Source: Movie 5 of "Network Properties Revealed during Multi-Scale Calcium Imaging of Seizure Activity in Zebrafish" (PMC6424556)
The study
The authors image neuronal calcium in awake, paralysed, agarose-embedded zebrafish larvae (5-6 days old), at whole-brain and single-neuron scale. They compare untreated larvae with larvae bathed in one of two chemoconvulsants: PTZ (a GABA-A receptor antagonist) or 4-AP (a potassium channel blocker).

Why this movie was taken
It is the single-neuron-scale example for 4-AP (4 mM in the bath, imaging begun at least 40 min after adding the drug). The fish is Tg(neurod1:GCaMP6f) in the unpigmented nacre background; GCaMP6f, shown in grey, gets brighter when calcium rises. Expression in the optic tectum is mosaic, so single neurons of its stratum periventriculare can be followed; the cerebellum, where baseline expression is prominent, is included as a reference. One panel, spinning disk confocal, 20× objective, 512 × 512 pixels. Recordings were made at 20-30 frames per second in 5-min epochs; the movie plays at 5× speed. No clock, scale bar or labels are visible in the frames supplied.

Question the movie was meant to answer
Under 4-AP, which neurons change in calcium, how often, and are the changes separate or shared between cells?

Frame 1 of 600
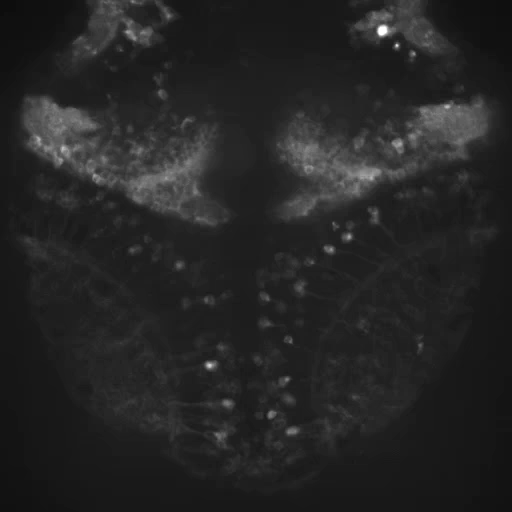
The tectum is the midbrain's main visual map. Neurons packed beside the midline in the stratum periventriculare each send a process outward into the lateral neuropil, where it meets retinal and other inputs; several such processes are visible here, leaving single somata. Caudal to the tectum lie the paired wings of the cerebellum, where neurod1 probably drives expression mainly in granule cells, so somata and neuropil merge into a dense band. GCaMP6f reports calcium, which in neurons enters largely through voltage-gated channels during spiking.

Potassium currents normally end each spike quickly and limit transmitter release. 4-AP blocks some of these channels, so spikes broaden, terminals release more and neurons become more excitable, while GABA-A receptors are not directly blocked. The test is whether this extra drive produces separate firing in individual cells or recruits them together.

At this moment the network is not in a generalized discharge: the tectal neuropil is dim on both sides, and only scattered periventricular somata stand out. The cerebellum's steady-looking glow fits its high baseline expression. Some bright somata, including a very bright one caudal to the cerebellum, may be firing, but a single frame cannot separate raised calcium from strong mosaic expression.

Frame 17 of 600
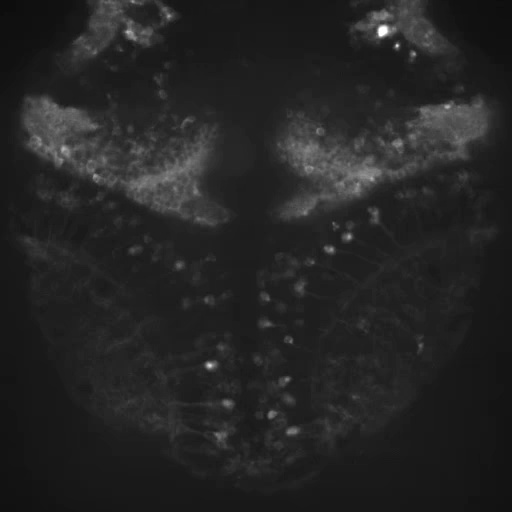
A few single neurons fire while the network around them stays quiet. At the cerebellar margin facing the tectum, one soma's calcium climbs to a peak near frame 4, then falls back to its frame-1 level by frame 17. It was already raised when the clip began. The rise takes a few frames and the fall well over ten, the usual shape when calcium enters during a brief burst and is then extruded and buffered; 4-AP may be prolonging the spikes.

The opposite wing is active at the same time: a soma deep in it and a small patch nearer its tectal margin brighten over the same first five frames. Another soma there rises only around frames 10 to 13, after the first has passed its peak. So some events overlap across the midline and others clearly do not, and with so few cells chance is a sufficient explanation.

Most bright tectal somata barely change and the tectal neuropil dims slightly. The very bright cell caudal to the cerebellum sits near the display's ceiling, so its steadiness cannot separate strong expression from high calcium.

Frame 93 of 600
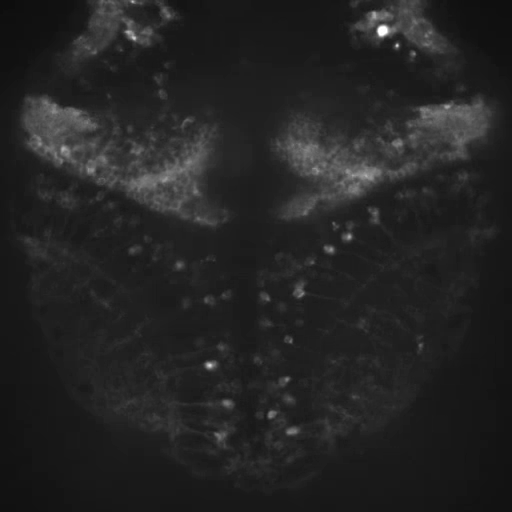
A periventricular tectal neuron fires two bursts, and by the second it is not alone. Calcium rises from about frame 22 in its soma, the process it sends laterally and an oblique line where that process ends, which is therefore very probably the cell's own arbor confined to one layer. All three peak near frames 28 to 30 and fall; the soma is well down by frame 50. A second, larger somatic rise begins at frame 52 and peaks near 62, and process and arbor brighten with it again. This is what spikes invading the whole neuron would produce. The arbor clears by about frame 75 while the soma is still raised at 93, as expected if a thin neurite with more membrane per volume removes calcium faster.

In the opposite tectal lobe, an oblique neuropil strip lights up at frames 52 to 53, within a frame or two of the second burst, and a soma beside the midline there follows near 58. Common input to the two lobes could do this, though one coincidence does not prove it.

A soma on the cerebellar margin flashes at frame 63. It is the immediate neighbour of the marginal cell that fired at the start, not that cell again. The rest of the tectal neuropil shows no surge.

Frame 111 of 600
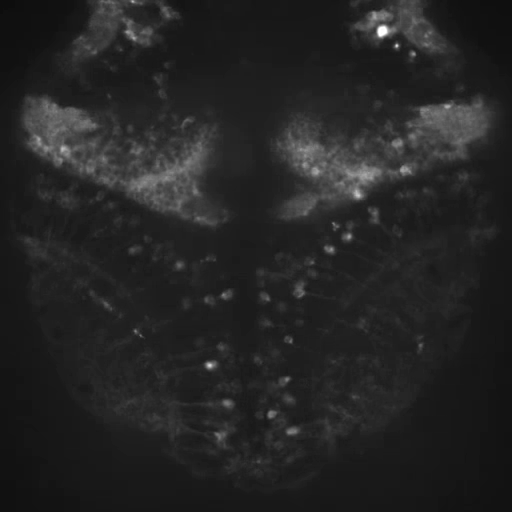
Several cells start to fire in a loose sequence, at first scattered and then within one cerebellar wing. Around frames 94 to 97 a soma on that wing's tectal margin rises, a soma deep in the opposite wing rises over the same frames, and an oblique neuropil strip and nearby puncta brighten in one tectal lobe. These lie too far apart to be a spreading wave; common input or chance could line them up.

The marginal soma stays raised while a second, nearer the midline on the same margin, begins only around frame 108, and a third, deeper in the wing, stands out by 111. The first leads the second by about a dozen frames, with cells between them staying quiet, so staggered firing under shared 4-AP excitability fits better than direct relay for this pair.

The strip is the one that lit earlier, so it has been re-recruited. The periventricular soma beside the midline on that side also fires again, but two or three frames after the strip and puncta. A neurite would not normally lead its own soma, so that cell is a doubtful source and an incoming axon becomes more likely. The wider tectal neuropil stays dim.

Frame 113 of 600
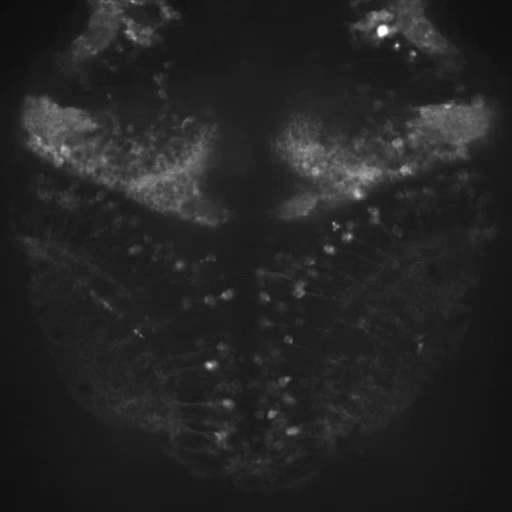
A broader event is just beginning. The three somata that rose in turn within one cerebellar wing stay bright over these two frames, as expected if calcium takes many frames to clear or firing continues. Meanwhile other cells start to climb: a lateral marginal soma in the opposite wing brightens by about a quarter between frames 111 and 113, a lateral soma in this wing rises more weakly, and two periventricular tectal neurons on this wing's side continue rises that began around frame 110. One of them lies beside the midline, the other close to the cerebellum.

The lateral neuropil of both wings has hardly moved, so at this moment the change is confined to scattered somata. Cells on both sides of the midline rising over the same frames could share input, but the steps are still small.

The oblique strip in the opposite tectal lobe dims slightly, while its puncta and the nearby midline soma hold or still rise. The strip therefore follows its own time course, which again argues against that soma as its only source.

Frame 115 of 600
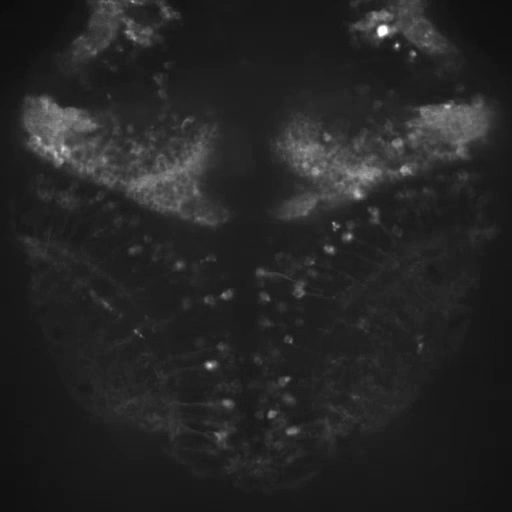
Both wings of the cerebellum switch on together. Between frames 113 and 115 the lateral neuropil brightens by about 16% in one wing and 11% in the other, in step, and lateral marginal somata on both sides jump with it. Medial cerebellum and most tectal cells barely change, so a focus shift cannot explain a rise this fast and this restricted. Lateral granule cells and their parallel fibres receiving a common input are the likeliest source, although the input itself is not visible.

Single neurons join in the same frames. In the wing where three somata are already raised, a fourth, deeper and nearer the midline, doubles in brightness by 115. A periventricular tectal neuron beside the midline, already rising, steps up further together with the thin process it sends laterally, as expected if spikes invade the neurite. No distant arbor clearly lights up with it.

The tectal neuropil stays near baseline, so this is a shared event within a restricted part of the network, not a generalized discharge. It weakens the idea that every cell here is firing on its own.

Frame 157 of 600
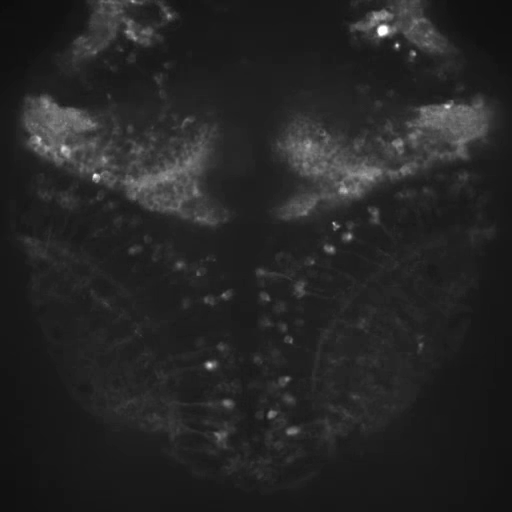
The bilateral cerebellar event peaks and a second one follows. Lateral neuropil in the two wings reaches its maximum at frame 117, about 25% and 19% above its level four frames earlier, then falls, the stronger side halving by about 122. Both wings rise again at frames 151 to 153, within a frame of each other. Such tight pairing across the midline points to shared drive, perhaps mossy-fibre input, rather than independent bursts.

Around this second rise, activity appears in one tectal lobe: a long, curved band of deep neuropil, with diffuse brightening lateral to it, builds from about frame 150 to 157, along with a few periventricular somata. The band crosses many cell columns, so it probably reflects neurites or afferent axons sharing one layer. The other lobe's neuropil stays flat. A soma in that other lobe and one on each cerebellar margin also rise by 157.

Between the two events, cells keep their own timing. A periventricular tectal cell near the cerebellum peaks about frame 125, and a cerebellar soma in the less active wing peaks near 135. The four earlier somata fall substantially and the oblique strip fades as calcium clears.

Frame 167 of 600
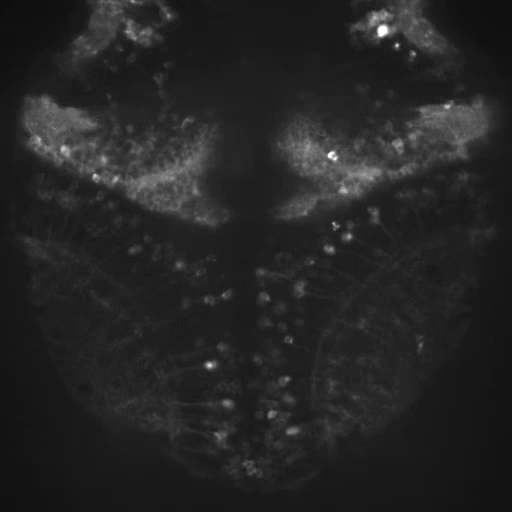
The event in one tectal lobe reaches its height and draws in further cells before it wanes. The curved neuropil band and the diffuse signal lateral to it peak around frames 160 to 162, about 6% above their level before the rise, and are falling by 167; the other lobe's neuropil does not follow. Touching somata at the rostral end near the midline brighten together by frames 159 to 160, and over the same few frames a marginal soma in each cerebellar wing peaks. Shared input could reach all of these, but most labelled neurons stay out, so this is a partial event and not a network discharge.

Deep in the cerebellar wing that earlier held four raised somata, one neuron switches on between frames 159 and 160, climbs further by 162 and is still rising at 167. Its calcium appears as a ring because cytoplasmic GCaMP6f is largely excluded from the nucleus. Its immediate neighbours do not join, and the continued climb suggests a burst of spikes.

In the opposite wing, one marginal soma fades while a nearby one begins to brighten, so even close cells can be out of step. The lateral cerebellar neuropil is falling on both sides.

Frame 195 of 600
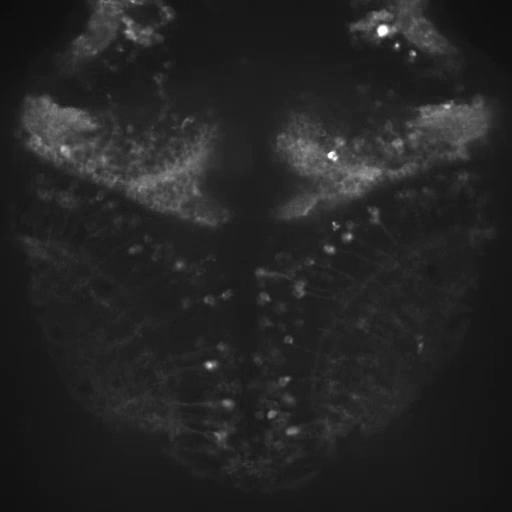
A smaller event shared by both cerebellar wings restarts a cell that was running down. In the wing with the persistent ring-like neuron, a soma nearer the midline is bright by frame 172 and fades over the next several frames on its own. The ring-like neuron dims to about frame 183, then climbs sharply to a new, slightly higher peak by 188, so its long signal reflects a renewed burst and not slow clearance alone.

That second burst has company. Between frames 181 and 184 a soma close by and another at the wing's medial edge switch on, and lateral neuropil rises by about 6 to 8% in both wings together, peaking at 184. All start within two or three frames of one another on both sides of the midline, which favours common input; the modest size and the many silent neighbours show that it recruits only a minority.

The touching rostral tectal somata fade together by 186, which supports a shared local event there, and the curved neuropil band weakens further. The neuropil in the tectum takes no part in the new cerebellar event.

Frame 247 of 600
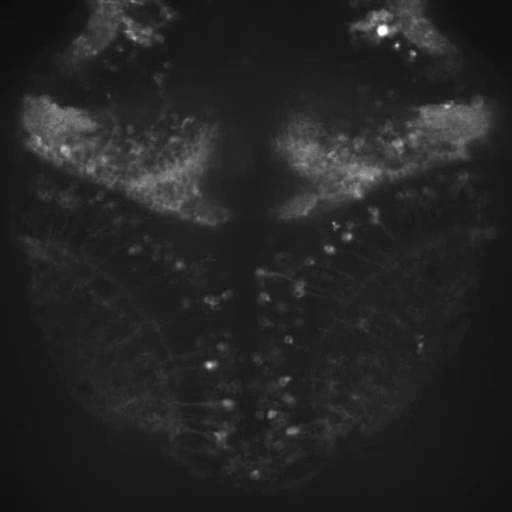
Cerebellar firing alternates between single cells and episodes that involve both wings. The ring-like neuron, still bright at frame 204, dims to half by about 224 and is only weakly raised by 247. This is slower than the other somata here, which typically halve within about 10 to 15 frames, so its burst probably tapered off rather than stopping abruptly.

As it fades, other cells in that wing take over. A small spot near the tectal margin brightens by 204, and a soma on that margin fires by 221; it is the second cell of the sequence near frame 110, now recruited again. Around frames 212 to 224 the medial tips of both wings brighten together, by roughly 8% and 14%, before falling. Somata deeper and more lateral rise by 230 to 238, and from about 238 the lateral neuropil of both wings climbs in parallel and is still rising at 247. Staggered single bursts and a shared background drive therefore coexist.

In the tectum, a soma at the rostral tip switches on around frame 242, and a small periventricular group beside the midline is brighter by 246. Most labelled tectal somata hold steady and their neuropil shows no surge.

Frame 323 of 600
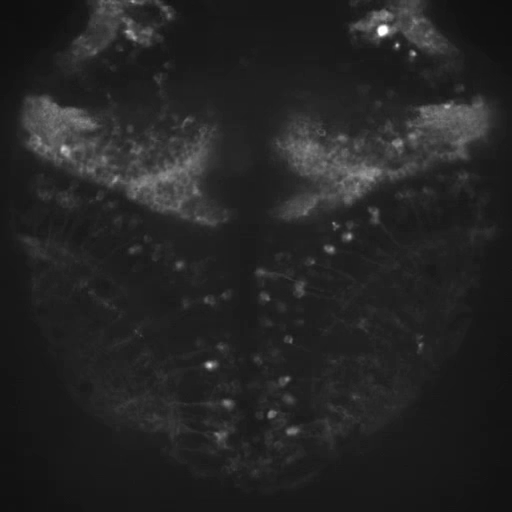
The two wings fire together at the start of this interval. The bilateral climb in lateral neuropil peaks at frame 250, and one soma on the tectal margin of each wing switches on within a frame of the other, at 249 and 250; both then decay together and are dim by about 272. The medial tips brighten on both sides too, by 252. Common input is a better explanation than chance. Smaller bilateral neuropil rises follow at about 264, 299 and 315.

Between these, cells differ. A ring-like soma deep in one wing switches on near 293 and fades by 310. In the other wing one ring-like soma is bright from about 290 to 300, while its neighbour shows two small separate rises, near 274 and 308, rather than one slow build-up.

In the tectum, the neuron whose arbor lit early in the recording fires again near 272, with its arbor hardly responding, so this burst was probably weaker. At frames 291 to 293 the oblique strip and puncta in the opposite lobe light again, and this time the midline soma on that side stays flat. That soma is therefore unlikely to be their source, leaving an incoming axon or an unseen cell. Rostral-tip somata rise within a few frames of them.

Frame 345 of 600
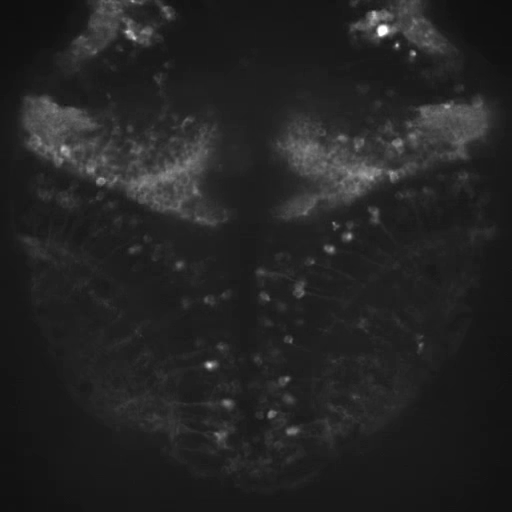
Neurons along the tectal margin of one cerebellar wing fire in quick succession, each as its own event. One soma switches on by frame 332, a more lateral one by 338, and a third, just medial to the first, only at 343 to 344, as the first dims. The order jumps outward and then back toward the midline, so it does not look like a wave passing from cell to cell; staggered bursts under 4-AP's raised excitability fit better.

The first step may be shared more widely. The periventricular tectal neuron that fired near frame 272 fires again by 329, and a marginal soma in the opposite wing follows by 333, so three distant cells start within about five frames. Common input could reach all three, but the lateral cerebellar neuropil does not rise with them as it did in earlier bilateral events; it falls on both sides through this interval, so chance remains a good explanation. The tectal soma declines slowly toward 345 and its arbor does not visibly respond.

By 345 a few somata caudal to the cerebellum also brighten on both sides. The earlier neuropil strip and puncta fade further, and the tectal neuropil shows no surge.

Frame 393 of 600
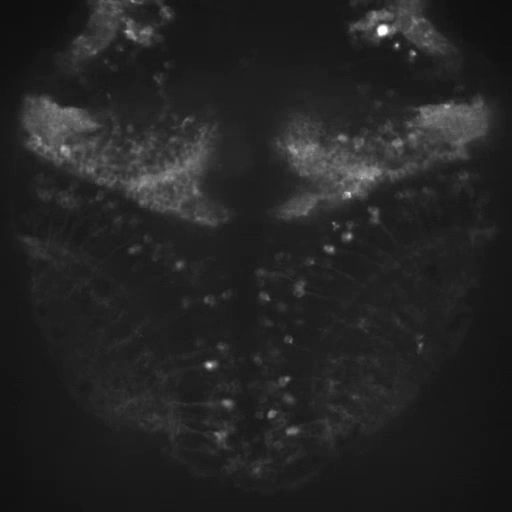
Cerebellar neurons keep firing in turn, but several turns now come in pairs across the midline. In the wing opposite the one that fired in quick succession, one soma rises at frames 346 to 348 and a brighter neighbour at 352 to 354, peaking near 356 and falling to about half by 371. In those same frames the last marginal soma to fire in the first wing steps up again, and a soma at the rostral tip of the tectum brightens by 357. The three starts fall within a few frames, so common input is plausible.

Around frame 380 to 381 a soma near the medial edge of the opposite wing switches on together with one in the first wing, again across the midline. Only five or six frames later a soma on the opposite wing's tectal margin jumps between 384 and 387, and it is still bright at 393; nothing on the other side matches it. Paired and solitary events therefore alternate.

The re-stepping marginal soma stays bright to about 365 and then fades, so its long signal comes from at least two bursts. The periventricular tectal neuron dims with its lateral process, consistent with firing ending throughout the cell. The tectal neuropil remains quiet.

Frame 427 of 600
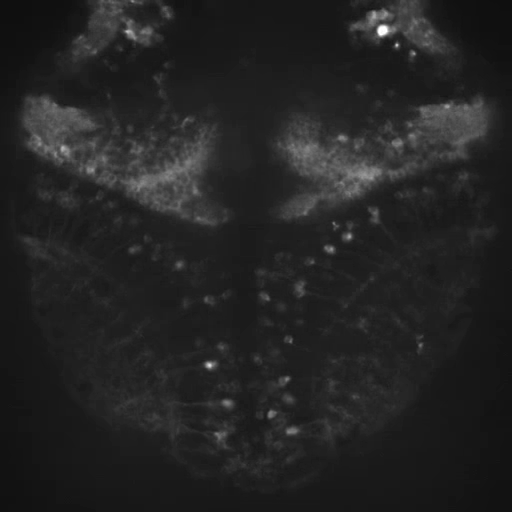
Cerebellar neurons keep firing in turn within the wing that fired in quick succession earlier. Near its lateral tectal margin a soma is clearly raised by frames 410 to 412 and fades by 421. By then a more medial marginal soma has switched on, and it remains bright at 427. Cells between them stay lower and the second lags by over ten frames, so staggered bursts fit better than contact-by-contact spread. Caudal to this wing, one soma peaks near 404 and has mostly decayed by 424, while another farther caudal rises by 412 and stays up. In the opposite wing, the marginal soma that switched on near 387 and the medial-edge soma both fade as calcium clears.

Between frames 424 and 427 a thin oblique line stands out in the tectal neuropil on the opposite wing's side. It follows the same course as the arbor that lit with a periventricular neuron early in the recording, including the same bright spots at its base and midway along it. That neuron's soma steps up slightly in the same frames. The line is therefore probably that cell's arbor again, now responding strongly compared with its soma, as might happen if input to the dendrite or a few spikes admit calcium mainly there. The surrounding neuropil stays dim.

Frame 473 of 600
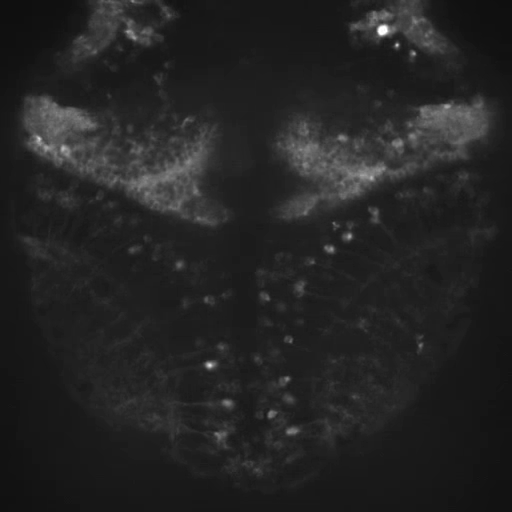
Neurons along the tectal margin of one cerebellar wing still fire one at a time, in an order that argues against spread between neighbours. The marginal soma that was bright at frame 427 fades, and a small one farther medial on the same margin switches on at 436, peaks near 440 and is down to about half by 458. A soma at the far lateral end rises only around 470 to 473, with the medial one still decaying. The lag is over thirty frames, so independent bursts remain the better reading for these cells. The nearby soma that has stayed bright throughout may be firing continually or simply express more GCaMP6f.

At the rostral end near the midline, the group of touching somata brightens again from about frame 454 to 459 and then fades. It is the group that lit as a set during the earlier one-sided tectal event, so these cells probably share local input or coupling.

In the opposite tectal lobe, the oblique arbor stays bright to about 436, declines from 439 and is back at baseline by 454. Its soma holds only a small rise. A thin neurite should clear calcium quickly, so its persistence suggests repeated activation. Most other tectal somata hold steady.

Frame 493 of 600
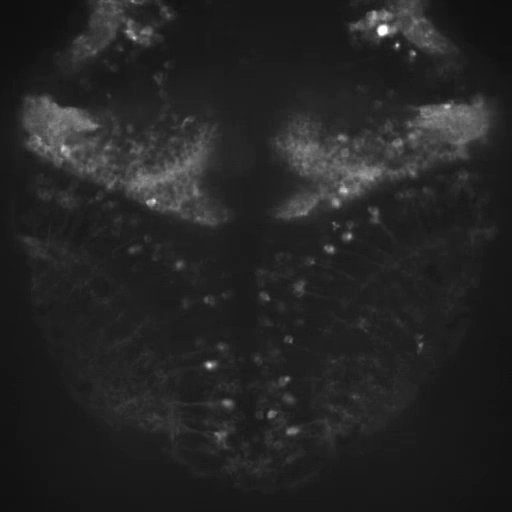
Activity gathers toward another event shared by the two cerebellar wings. The far-lateral soma that switched on just before 473 fades as calcium clears. In the opposite wing, a lateral marginal soma rises by frame 480, peaks near 482 and halves by 493, compatible with a short burst. Deeper in that wing a ring-like soma emerges around 481 and persists.

At frames 487 to 488 one soma on the medial part of each wing's tectal margin switches on within a frame of the other, and a second soma beside the one in the opposite wing follows by 490 to 491. This last cell and the one across the midline are the same two that started within a frame of each other near 250. A repeat of one pairing across the midline favours common input over chance, and the neighbour may be drawn in by the same drive or by local coupling.

At frame 493 the lateral neuropil of both wings begins to rise together, by about 7 to 9% in a single frame. Tectal somata and neuropil barely change, so this shared drive is confined to the cerebellum, but there it now reaches well beyond a few cells.

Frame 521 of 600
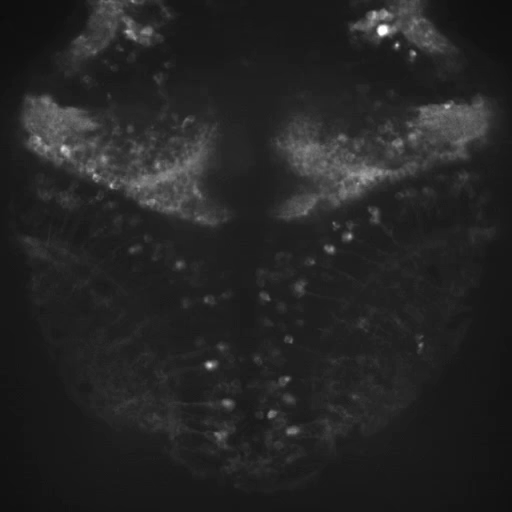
The cerebellum goes through two events shared by both wings. Lateral neuropil on the two sides peaks together at frame 495, about 20% above its level three frames earlier, with the three medial marginal somata still bright, and then decays over the following frames. Medial cerebellum rises only slightly and the tectal neuropil does not take part. Such a fast, restricted and bilateral rise points to common input to lateral granule cells and their fibres, though the input is not visible.

A second, smaller neuropil rise follows from about frame 507 and peaks near 510 to 512 in both wings. Two neurons with a short gap between them on one wing's tectal margin fire with it, both switching on at 507 to 509. Somata in the opposite wing start within the same few frames, so the pair is part of a bilateral event and not only a local one. Both pair cells are dimming by 521.

The medial marginal somata wind down: the two in the opposite wing halve by about 508, the one across the midline only near 519, so its firing probably continued a little longer. Most tectal somata hold steady, so the shared drive stays within the cerebellum.

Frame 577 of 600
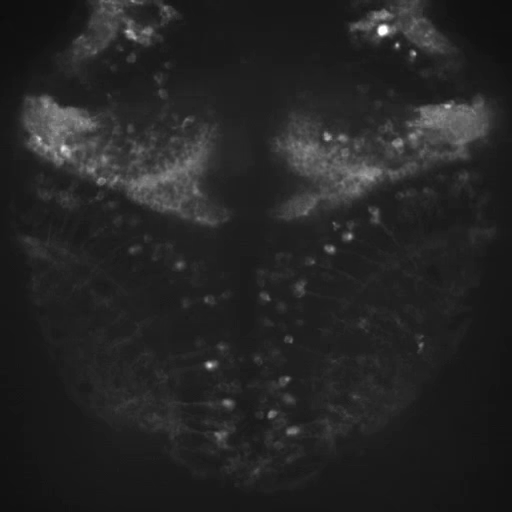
A marginal neuron fires twice amid neighbours that partly join it. As the pair that fired together fades, a soma in the gap between them rises at frames 522 to 528. It dims to 552, jumps again by 556 and is weak by 577. It is the cell that flashed near frame 63 and fired again after 343, so it has been recruited repeatedly. The earlier pair does not fire with it, but a soma just lateral rises at both bursts and one just medial joins the second within a few frames. Local coupling or shared input to this small cluster is therefore more likely than one cell's excitability alone.

Lateral neuropil rises in both wings near 525, again at 542 to 544, by about 10%, and at 576 to 578, more strongly in this wing. Each rise takes only a few frames while medial cerebellum and most tectal cells hold steady, so shared input to granule cells and their fibres fits and a focus shift does not.

A deep soma in the opposite wing jumps by 575, just before the last rise. The same cell fired with the first bilateral event near 115. Caudal to this wing a soma rises by 568, and one at the rostral tectal tip near 549. The tectal neuropil shows no surge.

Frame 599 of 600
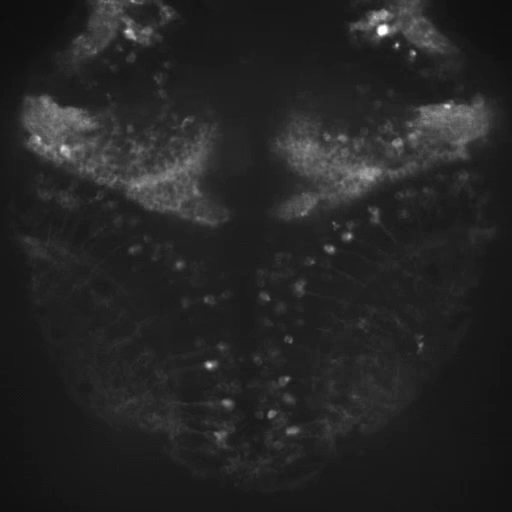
Shared and separate activity both continue as the recording ends. On one wing's tectal margin the twice-firing soma decays to near its surroundings by about frame 590, and the deep soma in the opposite wing and the one caudal to the first wing also decline as calcium clears. Near the medial end of the opposite wing's margin, a small spot appears around frames 584 to 587 and persists to 599, a new local event rather than the next step of a visible wave.

The lateral cerebellar neuropil does not hold steady: in both wings it peaks at 577 to 578, drops by 585, rises again to a peak at 589, dips near 593 and recovers partly. These rises are matched on the two sides, so repeated shared drive fits and a lasting focus change does not.

In the last frames a new tectal event begins. From frame 594 the lateral neuropil of one lobe brightens diffusely, by about 8% at its centre by 599. It is the lobe that hosted the curved band near 160, and again the other lobe stays flat and no source soma is clear. Most tectal somata hold steady. The recording therefore ends with local and bilateral events recurring and no generalized discharge.

